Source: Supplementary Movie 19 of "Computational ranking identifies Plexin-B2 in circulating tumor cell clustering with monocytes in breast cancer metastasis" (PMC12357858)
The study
The authors examine the transmembrane protein Plexin-B2 (PLXNB2, or PB2) in breast cancer, and test what it does in contacts between tumor cells and between tumor cells and white blood cells. They use knockout, knockdown, cell assays, mouse models and patient blood.

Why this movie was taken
It is the PB2 wild-type (control) condition of a mixed-cell assay; a separate movie shows PB2 knockout tumor cells. Human triple-negative breast cancer cells (MDA-MB-231, green) are mixed with human THP1 monocytic cells (yellow) at a 1:4 ratio. According to the methods, such mixtures are plated in flat-bottom 96-well plates coated with PolyHema and imaged in an IncuCyte live-cell imager. One panel, green and yellow/red fluorescence overlaid. Printed scale bar 300 µm; field 1.70 x 1.27 mm. No clock is printed and the frame interval is not stated; the methods say assays were monitored for 24 h, but the span of this movie is not given.

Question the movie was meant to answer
How are PB2 wild-type tumor cells and monocytes distributed relative to one another over time in suspension co-culture?

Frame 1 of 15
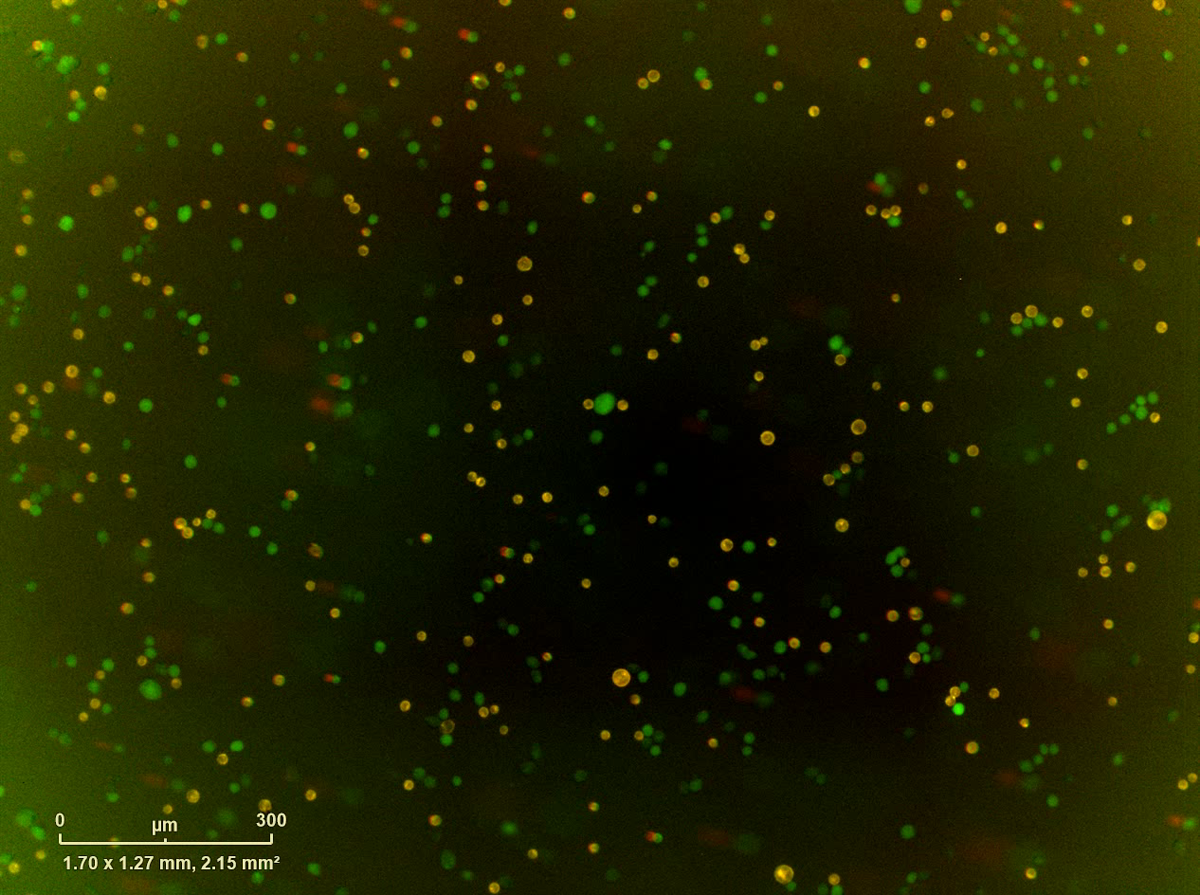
Two human cell types are about to meet with almost nothing else to hold onto: MDA-MB-231 breast cancer cells, here with normal Plexin-B2, and THP1 monocytic cells. PolyHema resists protein adsorption and integrin anchorage, so tumor cells that would normally spread stay round, and lasting contacts must come mainly from cell-cell adhesion. This loosely resembles shed tumor cells meeting white cells in blood, though without flow. Plexin-B2 is a semaphorin receptor whose GAP domain acts on Ras-family GTPases such as Rap, while its C-terminal PDZ-binding motif can dock exchange factors that activate RhoA [PMC8517024]; both routes can bear on adhesion and tension. In transfected fibroblasts it also binds itself moderately between cells [PMC1215486]. The experiment asks whether tumor cells carrying it join one another, monocytes, or both.

At the start, the mixture is dispersed. Tumor cells appear as evenly filled spheres and monocytes as spheres with brighter rims, mostly single, with a few doublets and small loose groups. These may be chance neighbours, or pairs left from incomplete dissociation, rather than adhesions. The two types are about equally frequent here although they were mixed 1:4, and many cells are blurred, so probably much of the mixture, monocytes above all, has yet to arrive. Several signals are split side by side, most likely a floating cell drifting between the two channel exposures, so these should not be counted as tumor-monocyte pairs. This near-random spread is the baseline for judging any clustering.

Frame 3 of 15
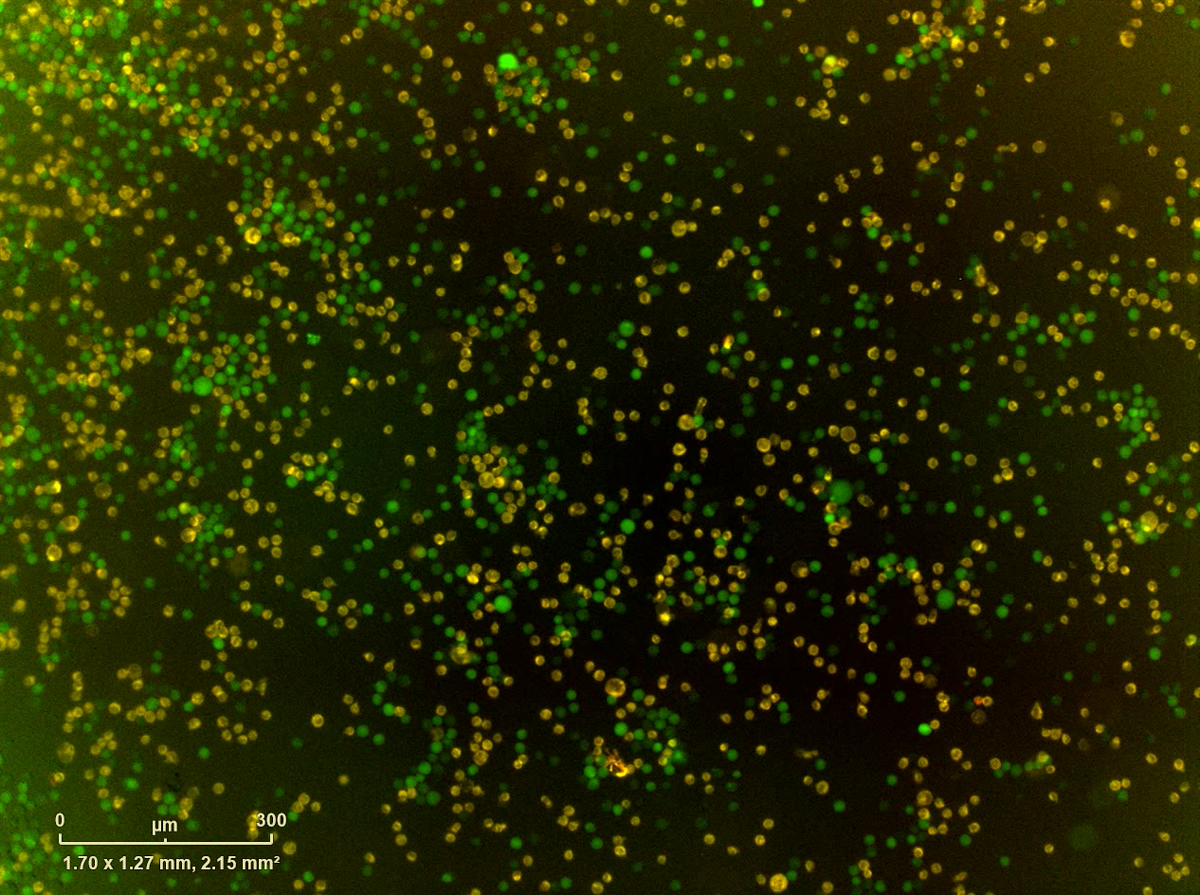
The cells first gather into loose islands, then a much larger population, mostly monocytes, joins them. Early in the interval, dispersed singles give way to patches of several to about twenty round cells separated by emptier areas. Fewer cells stand alone than the same number scattered at random would leave, and tumor cells sit side by side about one and a half times as often as locally shuffled identities predict, with monocytes at the patch edges or interspersed. Several patches keep their place and recognisable large cells as the newcomers arrive, so they are more than momentary encounters. Their cells remain distinct spheres without flattened, compacted borders, which suggests weak or young adhesion. Gravity and slow currents could also collect cells this way, so Plexin-B2's part cannot be read from this condition alone.

The later rise, densest toward one corner, is too large for division: over the interval tumor cells roughly double and monocytes increase about fourfold. It probably reflects continued settling, as suspected earlier, plus lateral drift. Monocytes now clearly outnumber tumor cells, so tumor-rich patches partly existed before most monocytes came, and their make-up may reflect order of arrival as well as preference. Many newcomers are still single, and across the field isolated cells are now about as common as chance predicts, so closeness alone is weaker evidence of binding.

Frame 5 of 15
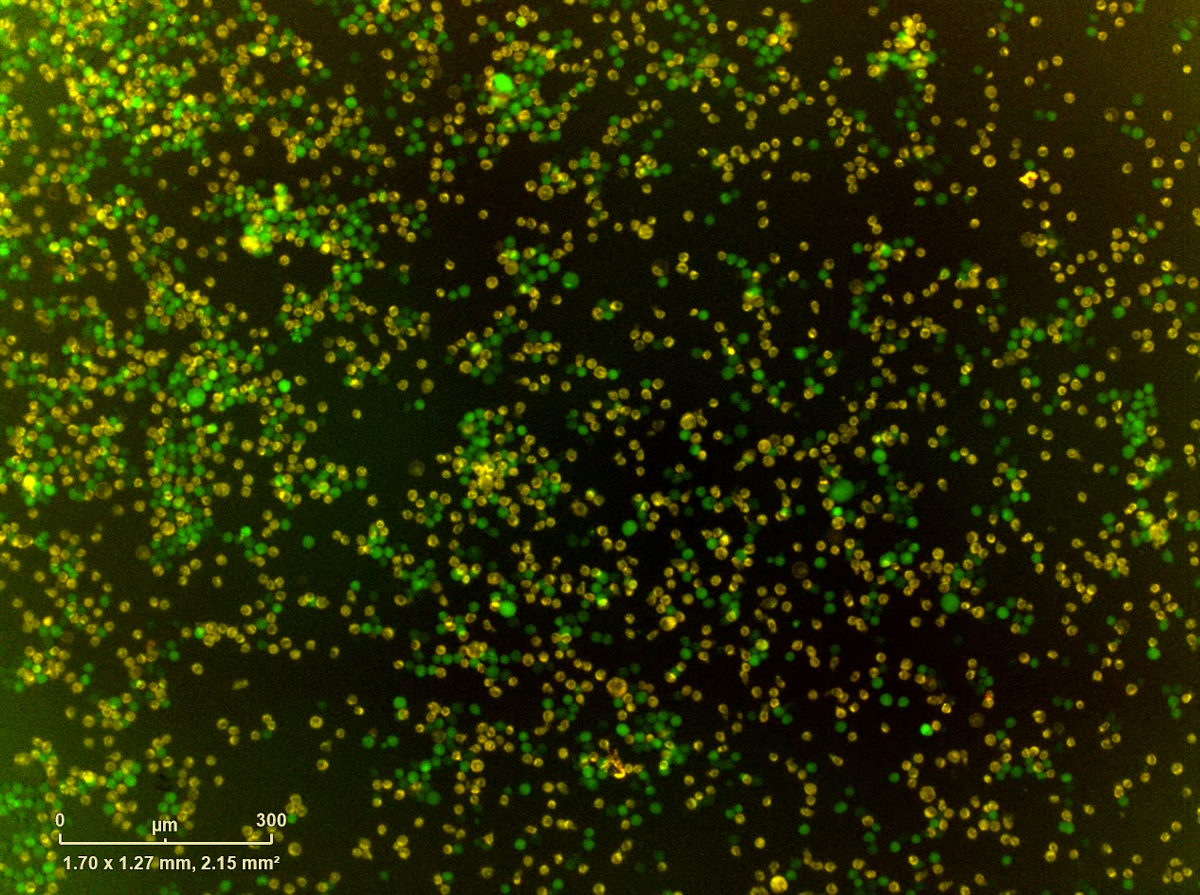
The islands now begin to tighten, and in places to pile up, rather than only collect cells. Monocytes first become more numerous again, by about two fifths, while tumor cells do not visibly increase, so late arrivals are mainly monocytes and the mixture moves toward its seeded excess of them. The later change is mainly rearrangement, with clearer lanes opening between patches. Several islands persist around the same unusually large tumor cells, so they probably act as nuclei that catch drifting neighbours.

The clearest case is the tumor-rich patch below the crowded corner. Its loosely spaced spheres draw together, then form bright knots where tumor and monocyte signals overlap and single outlines are lost. This is the first possible sign of compaction beyond loosely touching spheres. Cell-cell adhesion with actomyosin tension could produce it, and Plexin-B2 might tune both; MDA-MB-231 cells are reported to lack classical cadherins [PMC2656544], so another adhesive is likelier. In a widefield image, overlap can simply mean stacked cells, so it does not show fusion or engulfment.

Elsewhere, tumor cells still often lie beside tumor cells with monocytes interspersed, and most cells remain round and resolvable. Mixed clusters are forming, but the molecule holding them is not identified here.

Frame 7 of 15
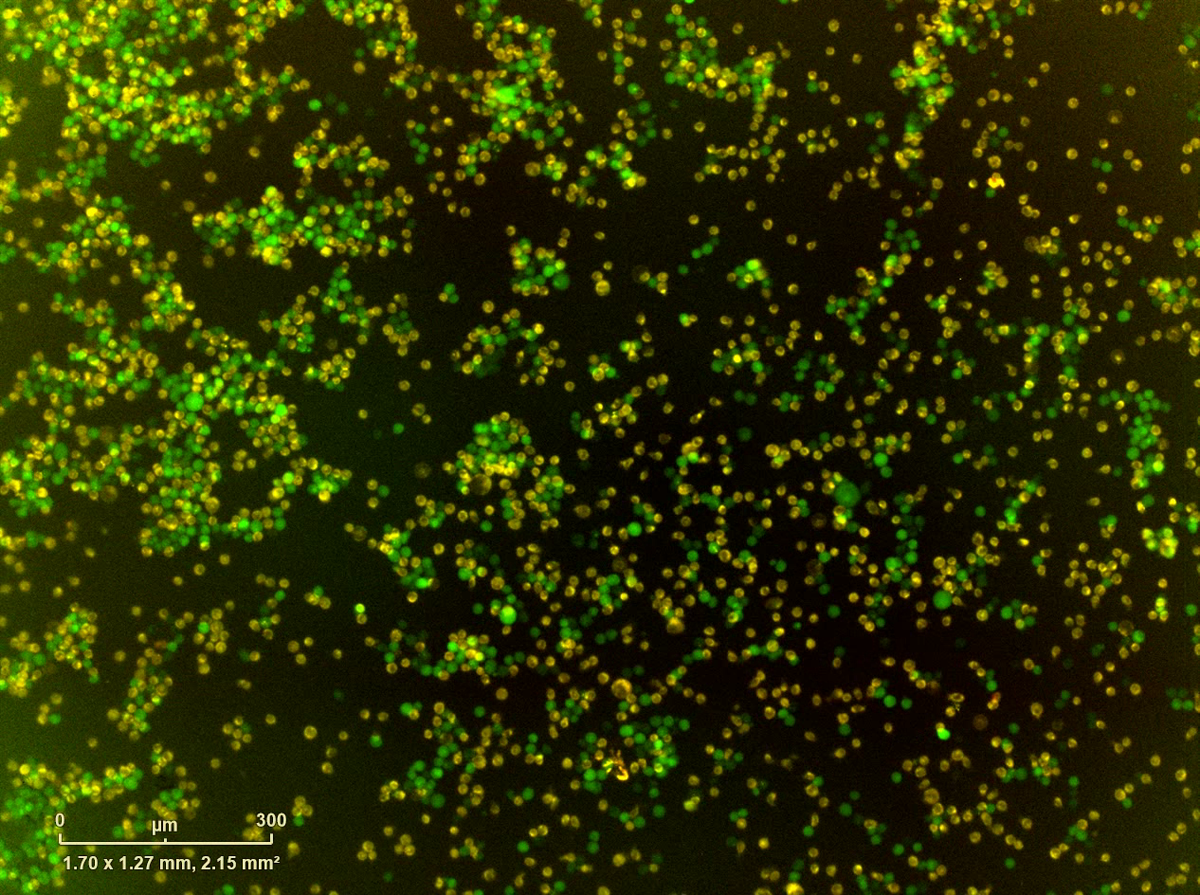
The mixed culture is now contracting from a scattered field into separate clumps and branching strands. Cells leave the gaps and join nearby groups, so lanes widen. Settling alone would tend to fill those gaps, so this favours cohesion, though currents could still sweep cells together. A loose group beside one large tumor cell closes into a compact mixed cluster. In the larger island below, a ring forms around a clearing, as if the cells were pulling toward a connected rim. Probably motile monocytes make and keep contacts, while tumor cells stick and draw neighbours in; no protrusions are resolved.

The bright knot noted earlier partly resolves into individual cells as its patch lengthens, so it was probably stacking more than compaction. Tumor cells still adjoin one another, with monocytes intermixed or at edges. Sparser areas remain largely dispersed, as expected if collisions limit growth. MDA-MB-231 cells lack E-cadherin; in other work, CD44 and ICAM1 promote tumor-cell clustering, so Plexin-B2 need not be the only adhesive.

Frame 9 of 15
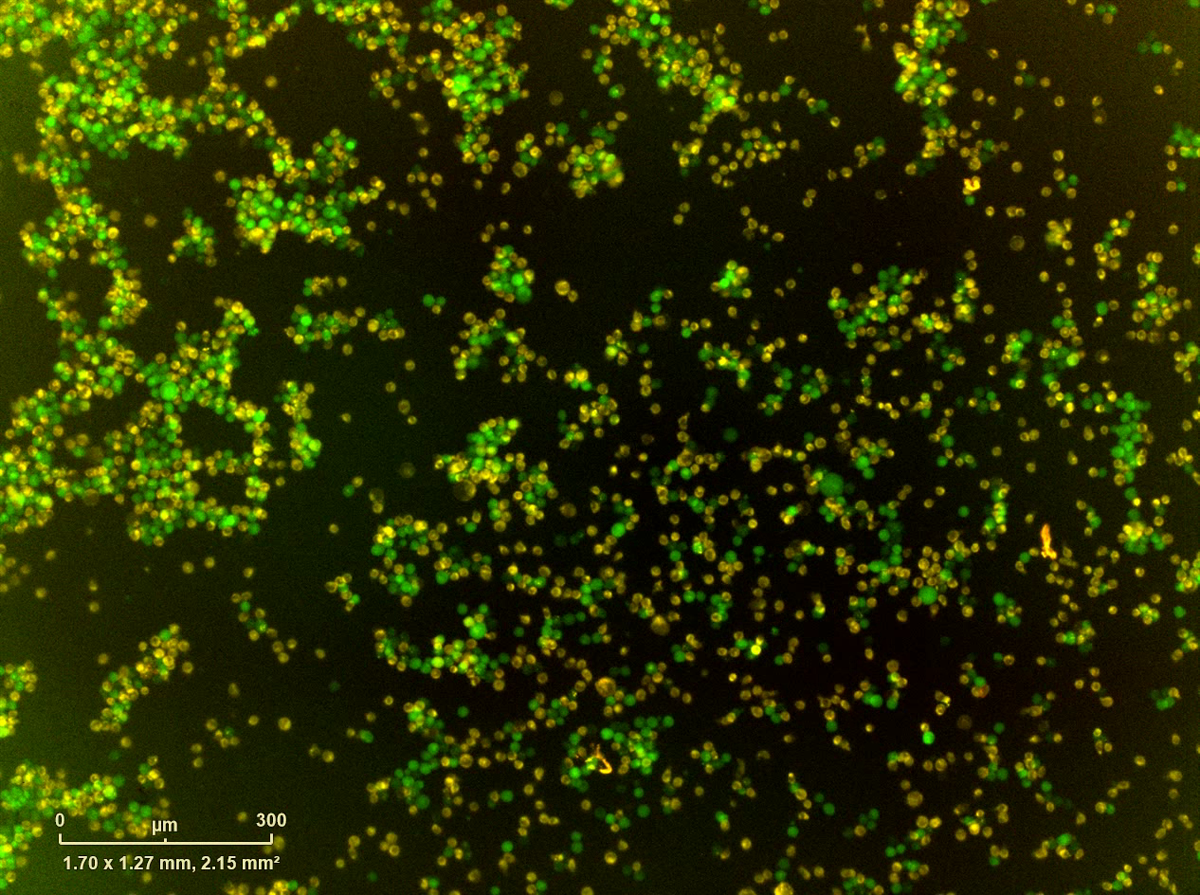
The mixed culture is coarsening into a cohesive network that both joins and tears. The elongated patch below the crowded corner sheds its left end as a small separate cluster, while its main body shortens, absorbs the loose group above it and becomes linked to the corner mass by a narrow chain made largely of monocytes. On the larger island, the ring persists, but a side cluster detaches from it and joins a neighbouring monocyte group, and an arm above it also breaks. Cells leaving in coherent pieces suggest real adhesion. The ruptures probably occur where few contacts bear the pull of contracting or crawling neighbours, although gentle flow could also stretch them.

Elsewhere, a loose group near the upper middle and a strand to its right draw into compact mixed clumps. Tumor cells form much of their interiors, with monocytes interspersed and at margins, so the types are not cleanly sorted. Cells remain round and distinguishable, and the sparse area forms only small groups. Plexin-B2 could influence both adhesion and tension, but this control cannot separate them.

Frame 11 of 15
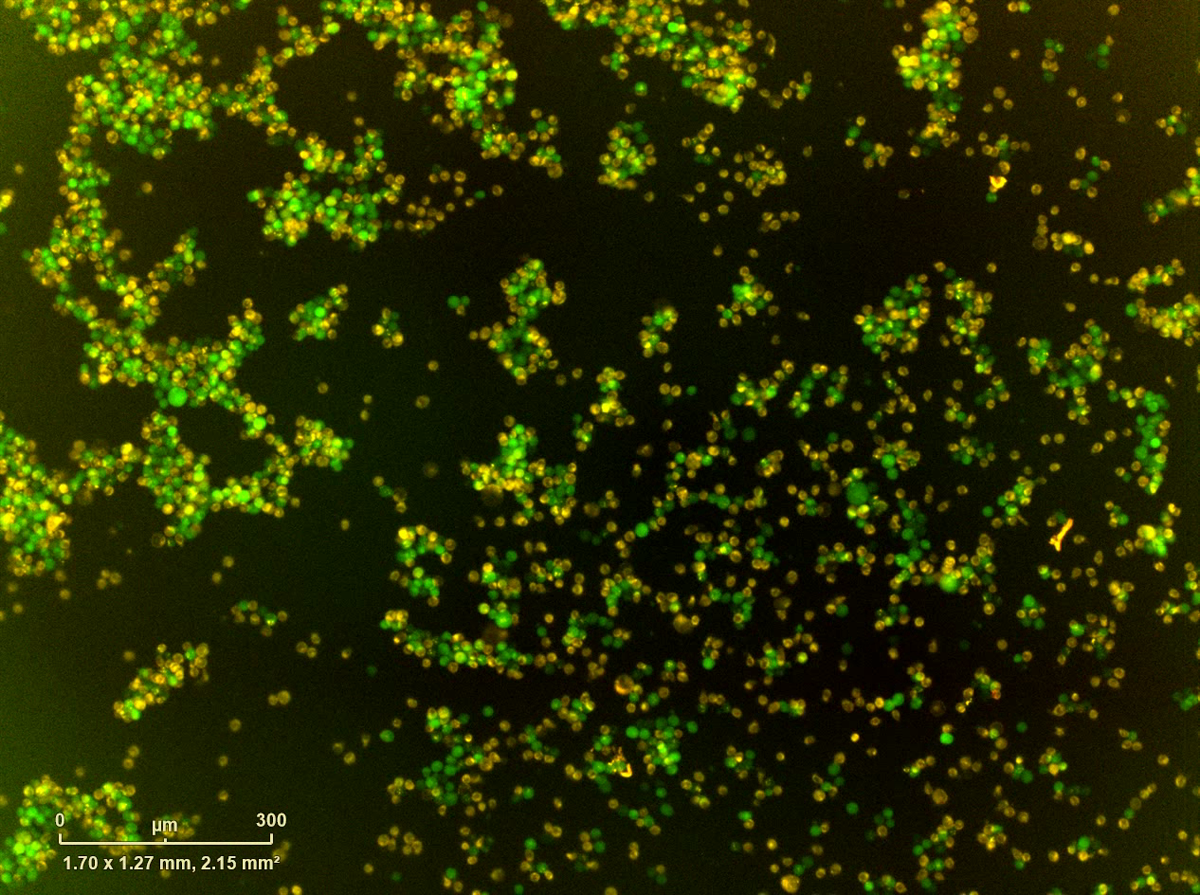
The mixed aggregates now grow mainly by fusing with one another, while the bridges between them thin. The small cluster shed earlier below the crowded corner drifts to the strand on its outer side and docks as a side arm. The cluster that broke from the ring rejoins its outer edge, so ruptured contacts can re-form. Two groups in the upper middle join into one elongated mixed cluster, and a loose patch left of them rounds up. Adhesion plus cell-generated tension would favour this, since fewer cells then face open medium.

Large clearings open across the ringed island, leaving its outer mass tethered by a narrow, monocyte-rich strand. An isolated cluster nearby tightens and swings as a unit, which suggests cohesive cells weakly anchored to PolyHema, though fluid motion may do the swinging. Tumor cells remain interspersed with monocytes, and the sparse region gains only small groups. Plexin-B2's contribution still needs the knockout comparison.

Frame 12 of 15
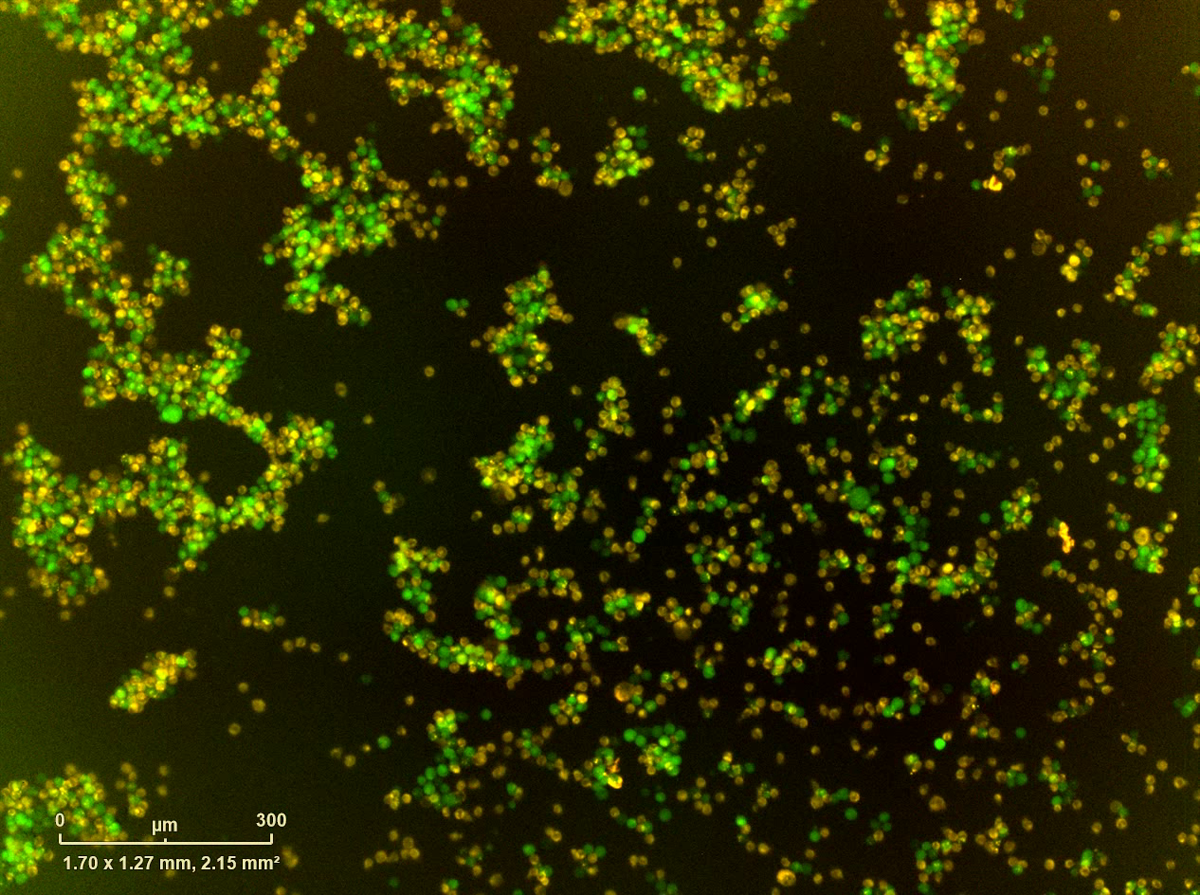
The mixed aggregates keep growing by docking with one another, and here the cells seem to strengthen their connections rather than break them. The compact cluster that lay free below the large upper-left aggregate joins its lower edge, and its small neighbour apparently attaches as a short tail. Monocytes trailing on the aggregate's far side gather closer to its margin.

The outer mass on the ringed island has not torn away: it shifts inward, and its narrow tether becomes shorter and broader. Cells that stay bound while rounding up or crawling could reel it in, although drift could also bring it closer. The ring's far rim thickens where the side cluster joins, while a near-contact beside the large tumor cell opens wider, so the network still yields at weak points.

The isolated cluster below tightens into a smoother rod, consistent with cells increasing their mutual contact. Tumor cells and monocytes remain intermixed, and the sparse region changes little, probably because its small groups meet less often.

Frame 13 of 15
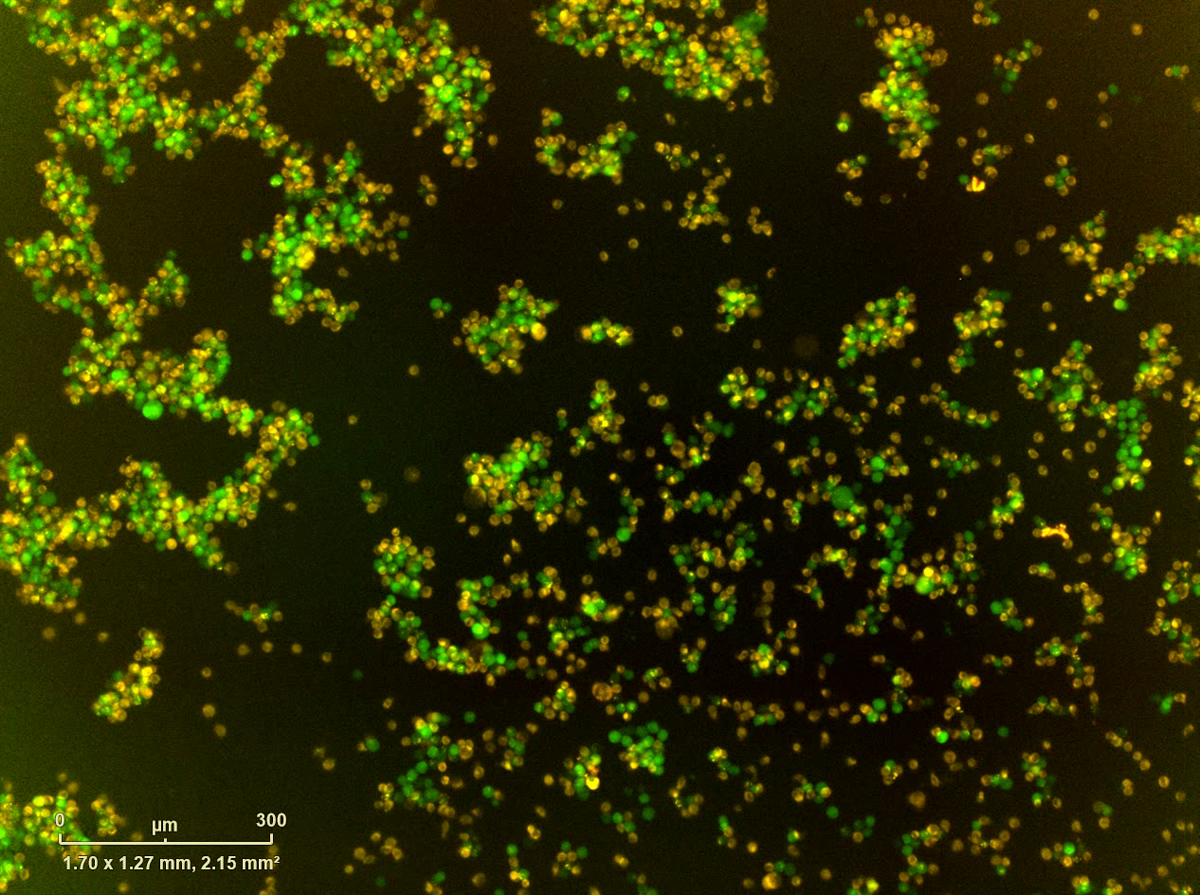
The mixed aggregates are rounding up and joining at short range, while a weak link in the larger network is stretched thin again. In the upper middle, a small group docks with its tumor-rich neighbour through a short chain. Below, two touching groups draw into one broader clump, and an elongated cluster becomes shorter and rounder. The upper end of the curved strand beneath them also curls into a ball. Cells that stay bound while exchanging neighbours would do this, lowering their exposed surface.

On the ringed island, the rim holds and its lower side gathers into a thicker mass, but the tether to the outer mass, which had just broadened, narrows to a few cells, mostly monocytes, and barely connects. The opening beside the large tumor cell also widens, so tension or drift still finds the weakest contacts. Gathering on one side of a thin link while the link thins is what cohesive masses pulling apart would show. Most of the field shifts together, so that displacement is not migration.

The isolated rod now bends and loosens, so its earlier smoothing was not lasting compaction. Cells remain round and intermixed, suggesting cohesive but still fluid aggregates. Whether Plexin-B2 supplies that cohesion remains untested here.

